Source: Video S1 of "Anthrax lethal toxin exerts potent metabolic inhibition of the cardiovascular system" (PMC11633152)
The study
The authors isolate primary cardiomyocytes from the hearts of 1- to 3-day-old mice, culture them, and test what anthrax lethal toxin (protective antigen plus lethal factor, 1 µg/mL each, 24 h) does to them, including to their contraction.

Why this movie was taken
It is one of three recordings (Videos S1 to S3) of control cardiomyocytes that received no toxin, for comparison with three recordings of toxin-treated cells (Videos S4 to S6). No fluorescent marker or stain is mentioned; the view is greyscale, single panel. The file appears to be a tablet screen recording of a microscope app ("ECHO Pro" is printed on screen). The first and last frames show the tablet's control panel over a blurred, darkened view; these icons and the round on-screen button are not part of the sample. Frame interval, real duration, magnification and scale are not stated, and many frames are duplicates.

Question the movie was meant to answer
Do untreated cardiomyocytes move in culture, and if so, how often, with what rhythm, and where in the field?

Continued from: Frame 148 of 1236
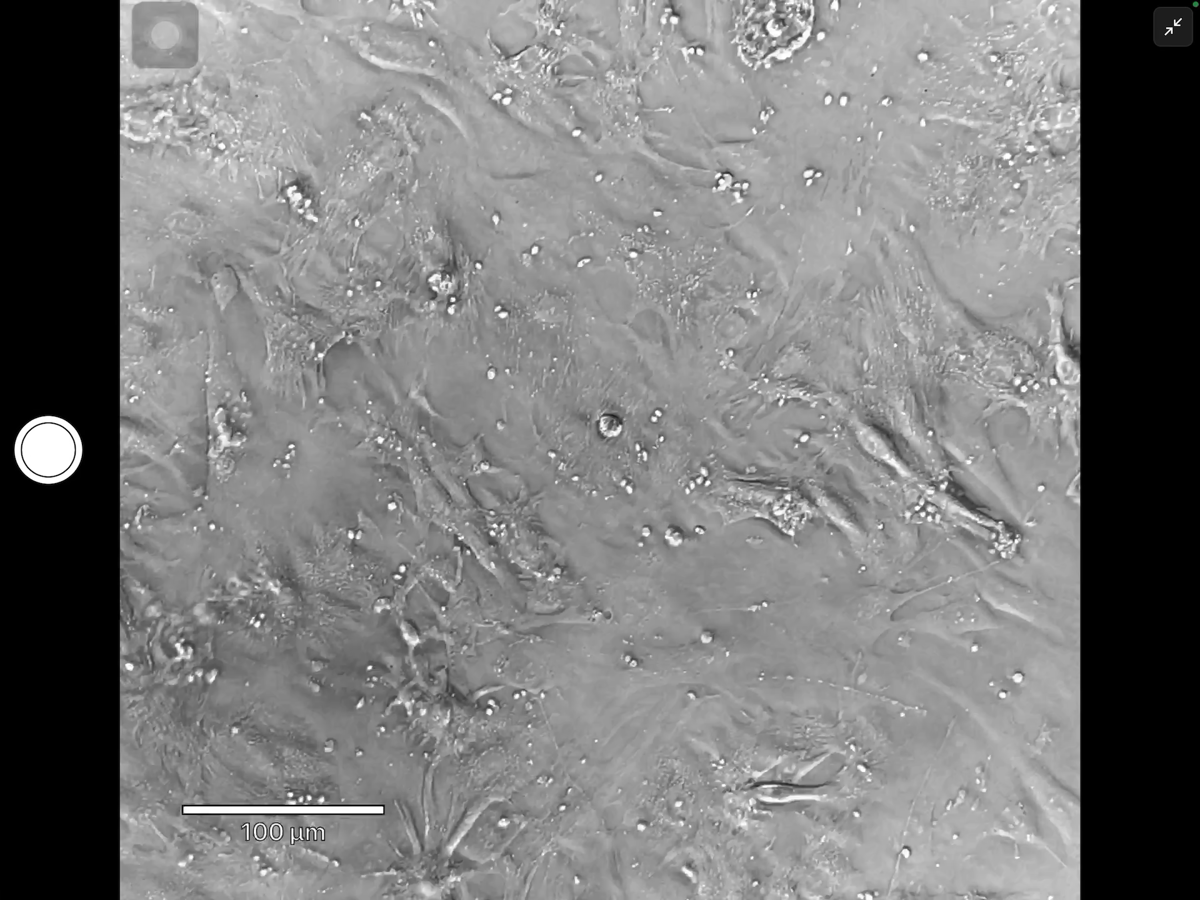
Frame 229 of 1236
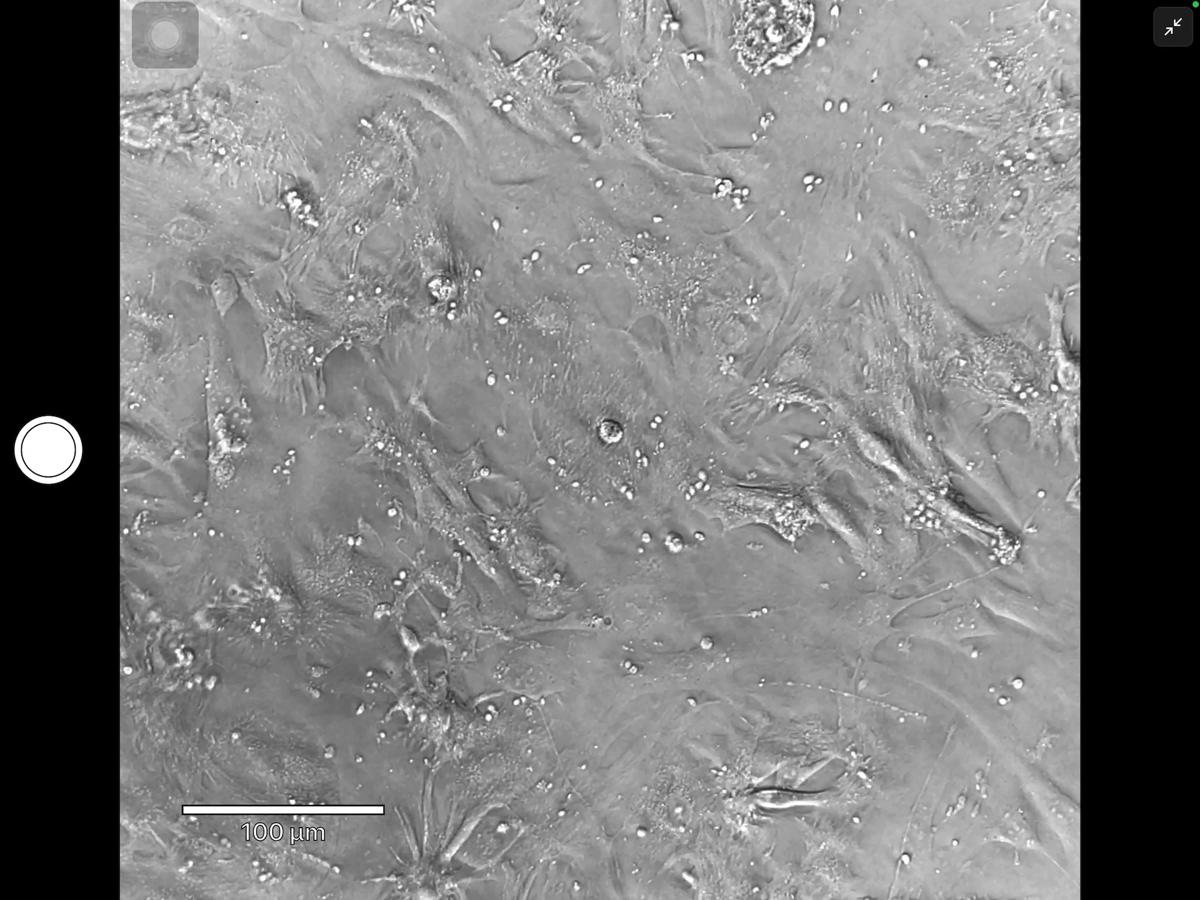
The heart cells are beating. As the dish comes to rest, sliding about 3 µm further with a small overshoot, a movement remains that the dish cannot explain. Cells in several parts of the sheet move out and back together, while loose bodies lying in cell-free gaps and the far end of the thick strand stay within a few tenths of a micrometre. Contractions come near frames 184, 210 and 224, the last two about 15 frames apart.

The stroke is clearest at the strand. Its pale spindle-shaped body is drawn along the strand's axis toward the fixed far end and then released, by about 2 to 3 µm. Granules in the fibre-filled flat cell above, and cells left of the central round body, make strokes of 1 to 2 µm. Movement this quick and reversible is what a calcium transient should produce: myosin shortens the sarcomeres against firm attachments, and the cell relaxes as calcium is cleared. Crawling would not reverse.

The slender lower cell keeps its shape and its ends hardly move, so it is either quiescent, not muscle, or too firmly held to shorten.

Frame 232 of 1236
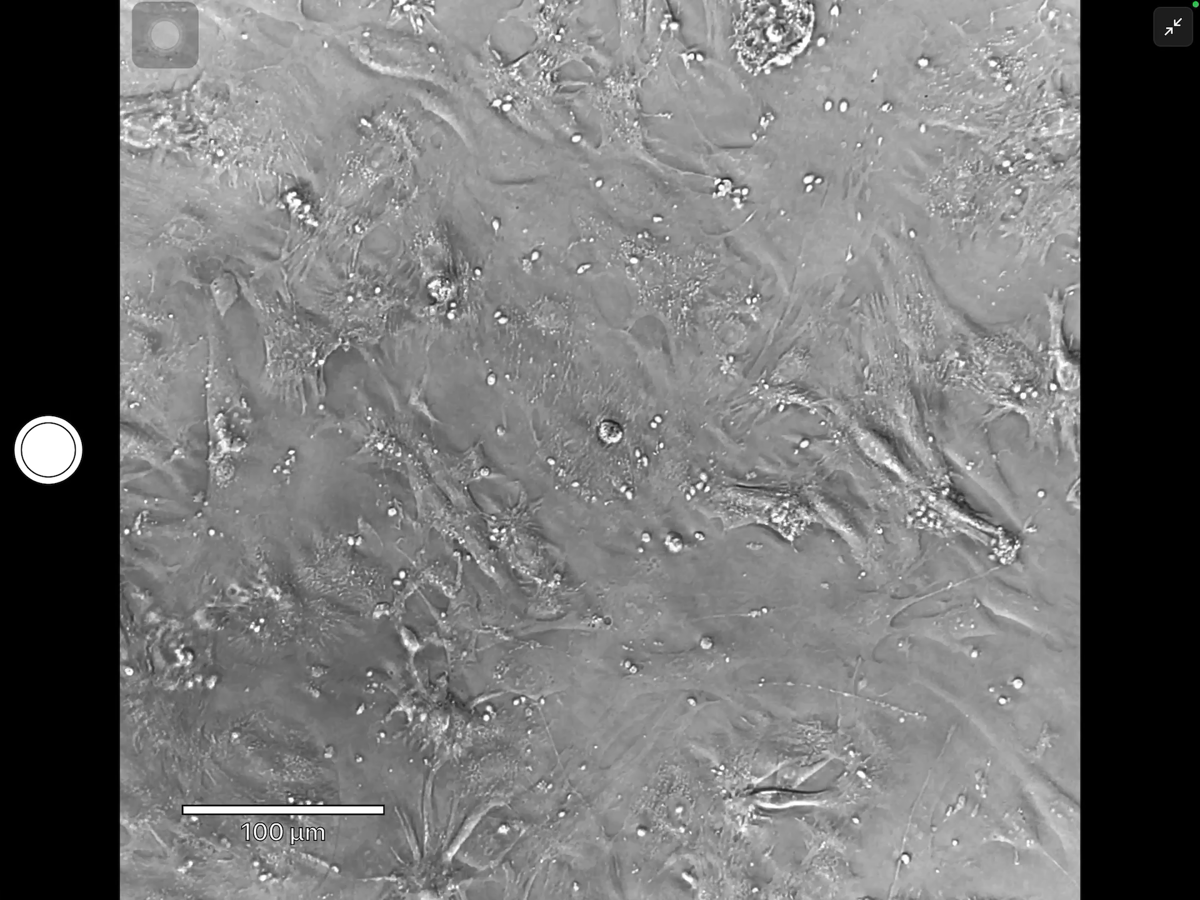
The heart cells are in the middle of a beat, probably relaxing. Over these three frames the loose bodies and the strand's far end stay within about 0.1 µm, while granules in the fibre-filled flat cell move about 1.6 µm and those of a cell left of the central round body about 2 µm. The spindle-shaped body moves less, about 0.8 µm. Separate parts of the sheet therefore change at once and by different amounts, which dish drift or refocusing cannot do.

The move is back toward the position these cells hold for most of each cycle, so it is probably relaxation: as SERCA and the sodium-calcium exchanger lower calcium, the cross-bridges let go and stretched attachments pull the cell contents back. Flat, well-anchored cells contract almost isometrically, which would explain why their contents shift while their outlines barely move.

The timing fits the contractions just before this interval, so this is part of the same rhythm and not an isolated twitch.

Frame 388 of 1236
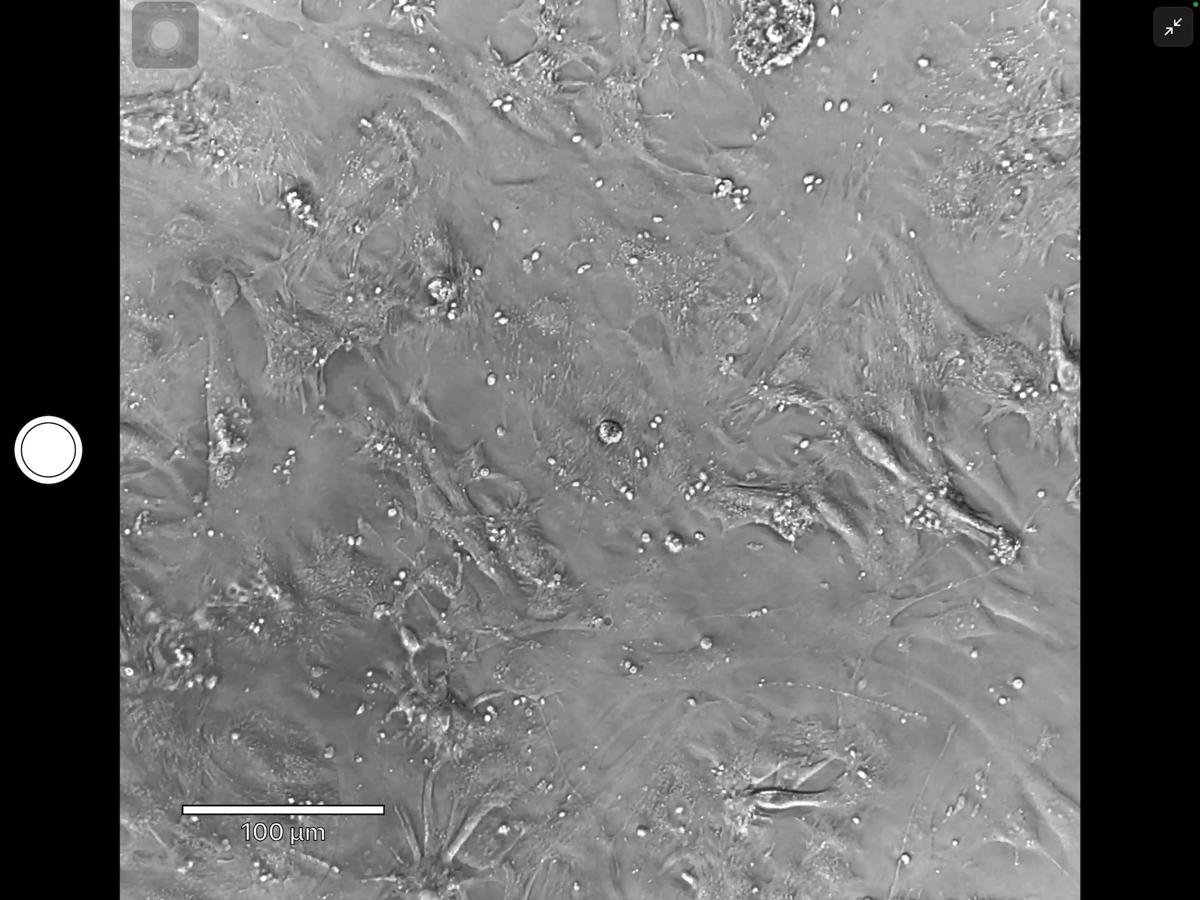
The heart cells keep beating through this interval, with about six contractions and no net change in where the cells sit. The strand's spindle-shaped body repeatedly moves 2 to 3 µm toward the strand's fixed far end and back. The fibre-filled flat cell, a granular cell near the edge of the sheet above it and cells left of the central round body move in the same cycles, while loose bodies stay within about 0.2 µm. The beating is therefore spread across the sheet and not confined to one junction.

The first contractions come about 16 frames apart, near 240 and 256. From about 270 onward they come every 28 to 31 frames. Shortening and relaxation both stretch about twofold, in all patches together. A slower pacemaker would mainly lengthen the pause between beats, so the recording's own frame timing probably changed; the two other untreated recordings have a similar slow-looking stretch early on. A real slowing of the heart cells can't be ruled out without a clock.

Which cells are active and which are pulled can't be told from movement alone.

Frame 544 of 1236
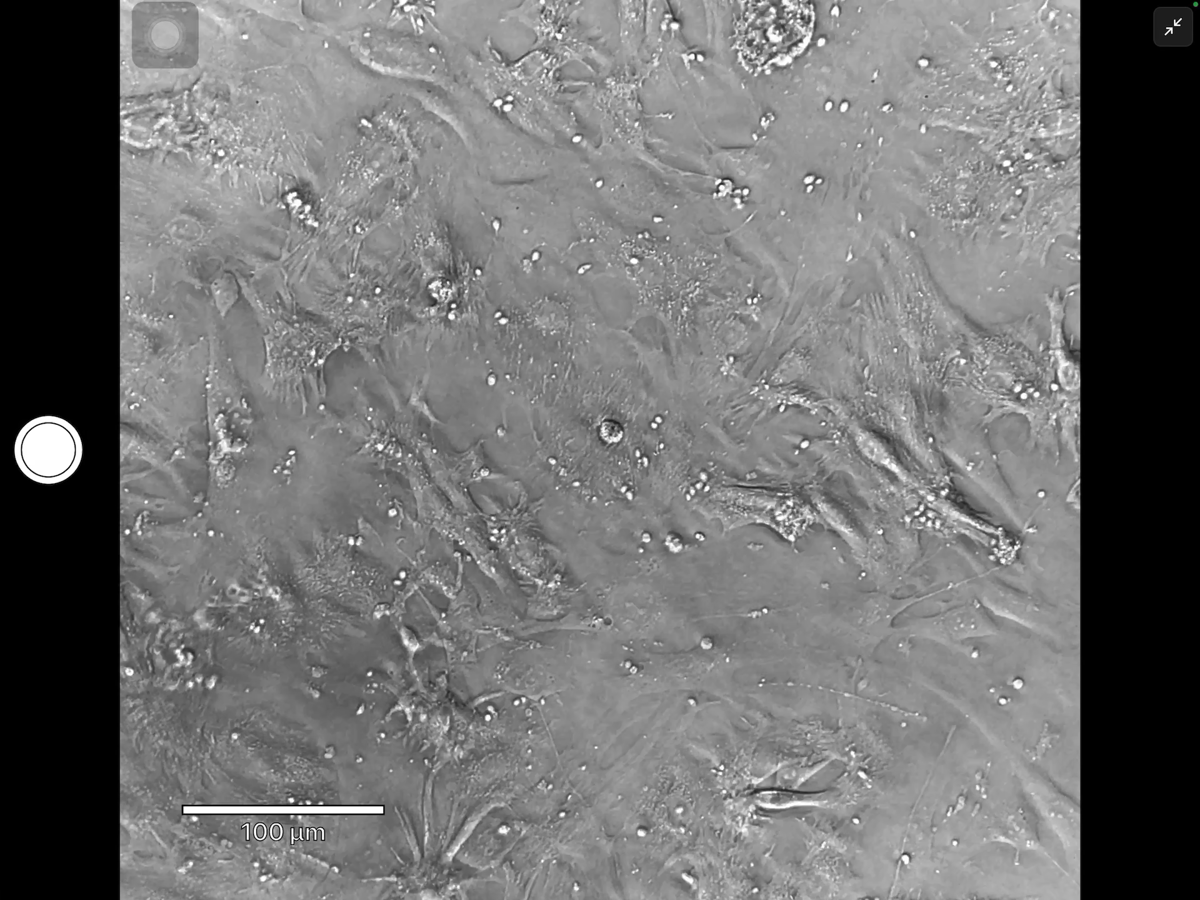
The heart cells beat regularly, about ten times in this interval. Contractions are back to one every 15 to 16 frames, and stroke and relaxation are both quick again.

At the strand, each beat pulls the spindle-shaped body about 2.5 µm toward the fixed far end. The roughly 80 µm between them shortens by about 3%, then recovers fully, so the strand ends in the same shape and place. Such a small stroke suits muscle working against firm attachments and a stiff dish. The fibre-filled flat cell's granules also move about 2.5 µm, partly in the opposite direction, as if it were shortening along its own fibres.

Cells left of the central round body and near the edges of the sheet move at the same interval, by 1 to 2.5 µm, while loose bodies between them stay within about 0.2 µm. Cells this far apart sharing one interval are probably coupled through gap junctions; in other work, isolated mouse cardiomyocytes have widely scattered intervals [PMC8178324].

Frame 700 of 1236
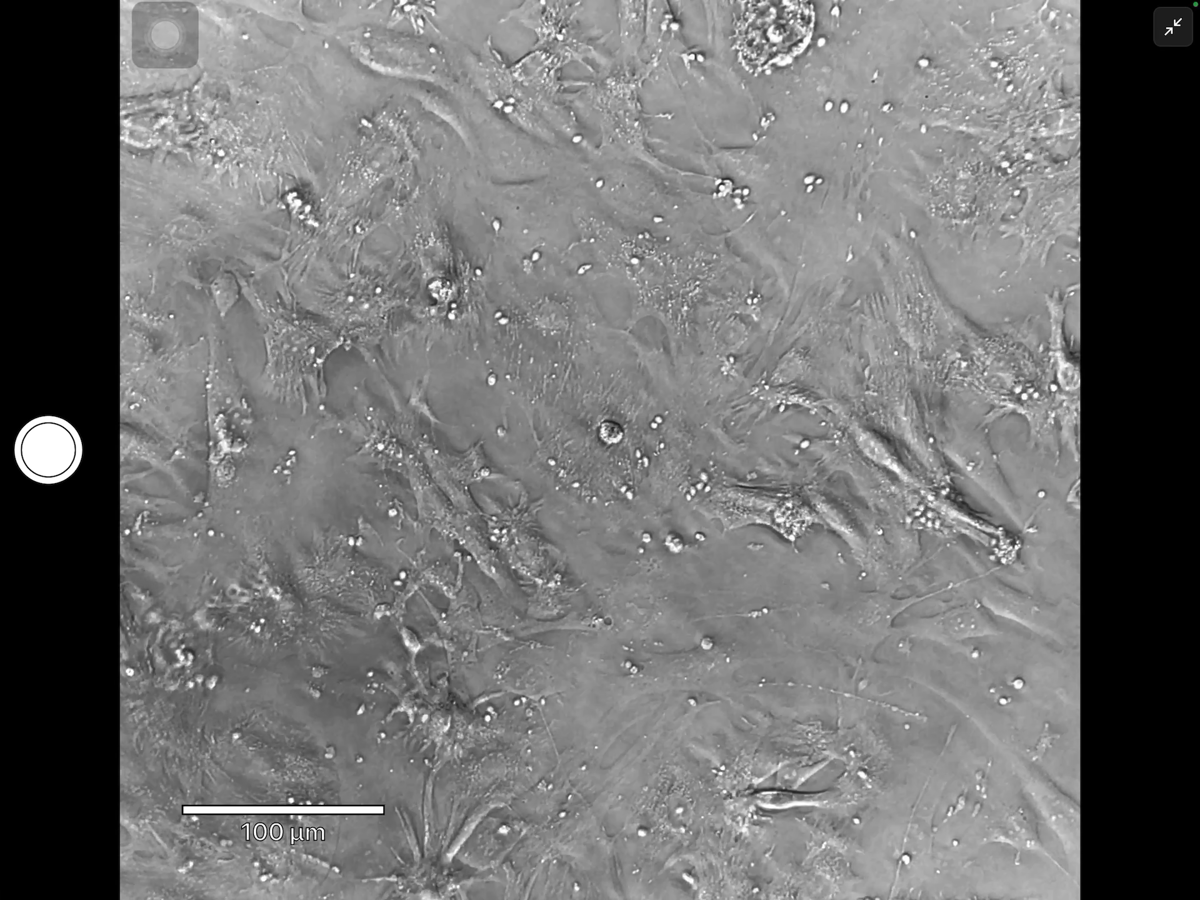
The heart cells continue the same steady beat, with about ten more contractions, 14 to 17 frames apart. Between beats the strand, the fibre-filled flat cell and the cells left of the central round body return to the same resting places, so each contraction is followed by full relaxation and the sheet neither crawls nor shortens lastingly.

The changing look of the folds where the flat cell meets the strand, and of granules elsewhere in the sheet, is this cycle caught at different moments. With calcium high, myosin bunches the cell body; as SERCA clears the calcium, the folds open again.

The movement is shared but not identical. The spindle-shaped body and the flat cell move about 2.5 µm, cells left of the central round body 1 to 2 µm, and the lower slender cell almost none. Stronger myofibrils, looser attachments, or passive pulling by an active neighbour could each explain the difference. Because every patch keeps the same interval beat after beat, a common excitation is likelier than several clusters pacing themselves independently.

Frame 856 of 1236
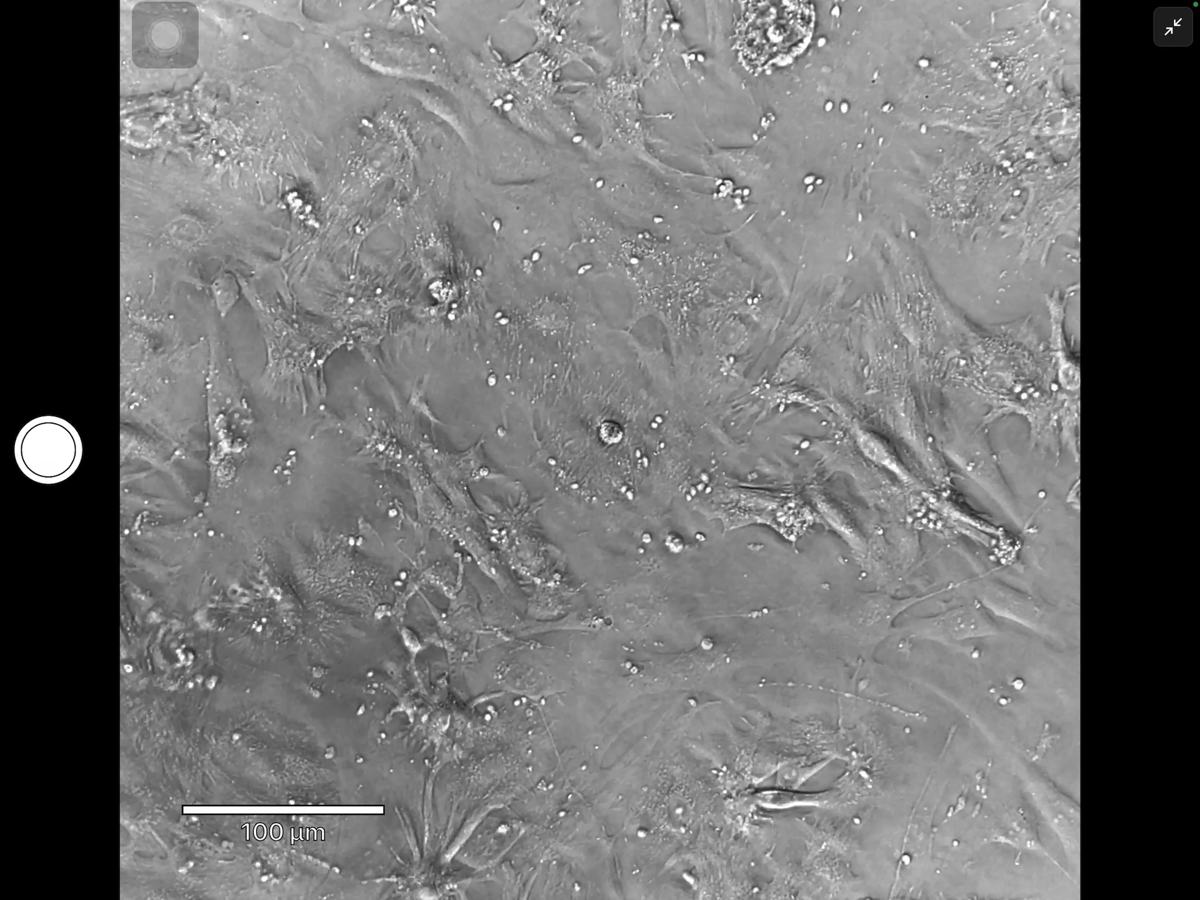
The heart cells go on beating steadily, with about ten contractions and no missed beat that I could find. The strand's spindle-shaped body spends part of each cycle near its resting place and is then drawn about 2.5 µm toward the fixed far end and released. Its narrower, sharper look and its rounder look belong to opposite parts of that cycle.

Cells left of the central round body take part too: they move 1 to 2 µm at the same interval as the strand and the fibre-filled flat cell. Other patches near the margins of the field also beat, while flat stretches of sheet and the loose bodies lying in them stay still. These still areas may be fibroblasts, or muscle too firmly held to move.

The patches keep a fixed timing to one another. The strand, the flat cell and the upper left cells reach their furthest point at nearly the same moment, whereas an elongated group lower left of the central round body peaks about a third of a cycle later. That lag could be slow conduction, or passive recoil after neighbours relax.

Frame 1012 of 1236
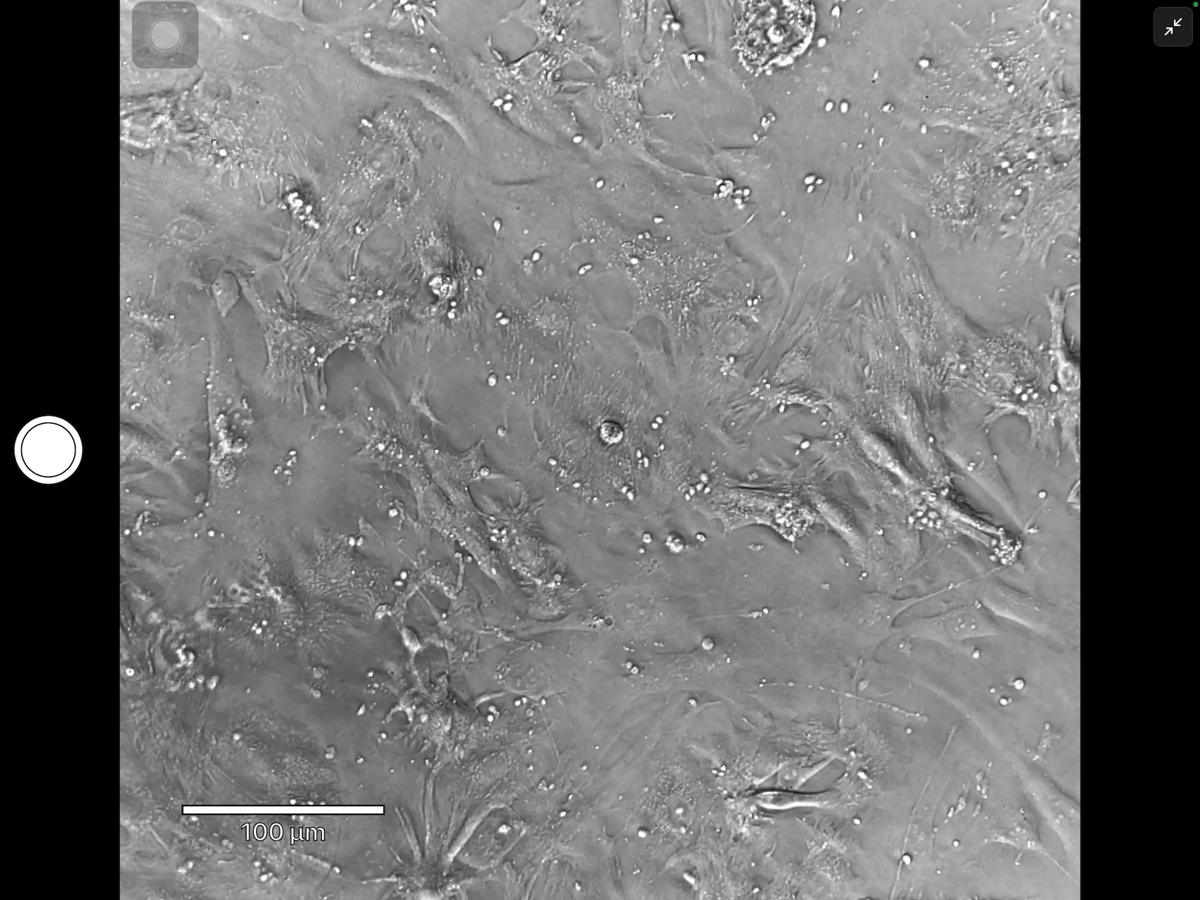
The heart cells hold their rhythm, with about ten contractions at intervals of 14 to 18 frames, a scatter no larger than the spacing of the frames themselves allows. A pacemaker this steady suits cells that set one another's timing through electrical coupling, because a lone cell usually drifts more.

At the strand, the spindle-shaped body again moves about 2.5 µm along the strand's axis and returns each time, while the far end moves by only about 0.2 µm. The far end therefore behaves as an anchor and the strand shortens toward it. The fibre-filled flat cell moves by a similar amount in each cycle, and its fan of fibres and its folds change look as it does so.

The lower slender cell still hardly moves, and the loose bodies stay in place, so neither drift nor refocusing produces the cycle. There is no net shortening after ten beats: the cells relax completely, with no sign of contracture.

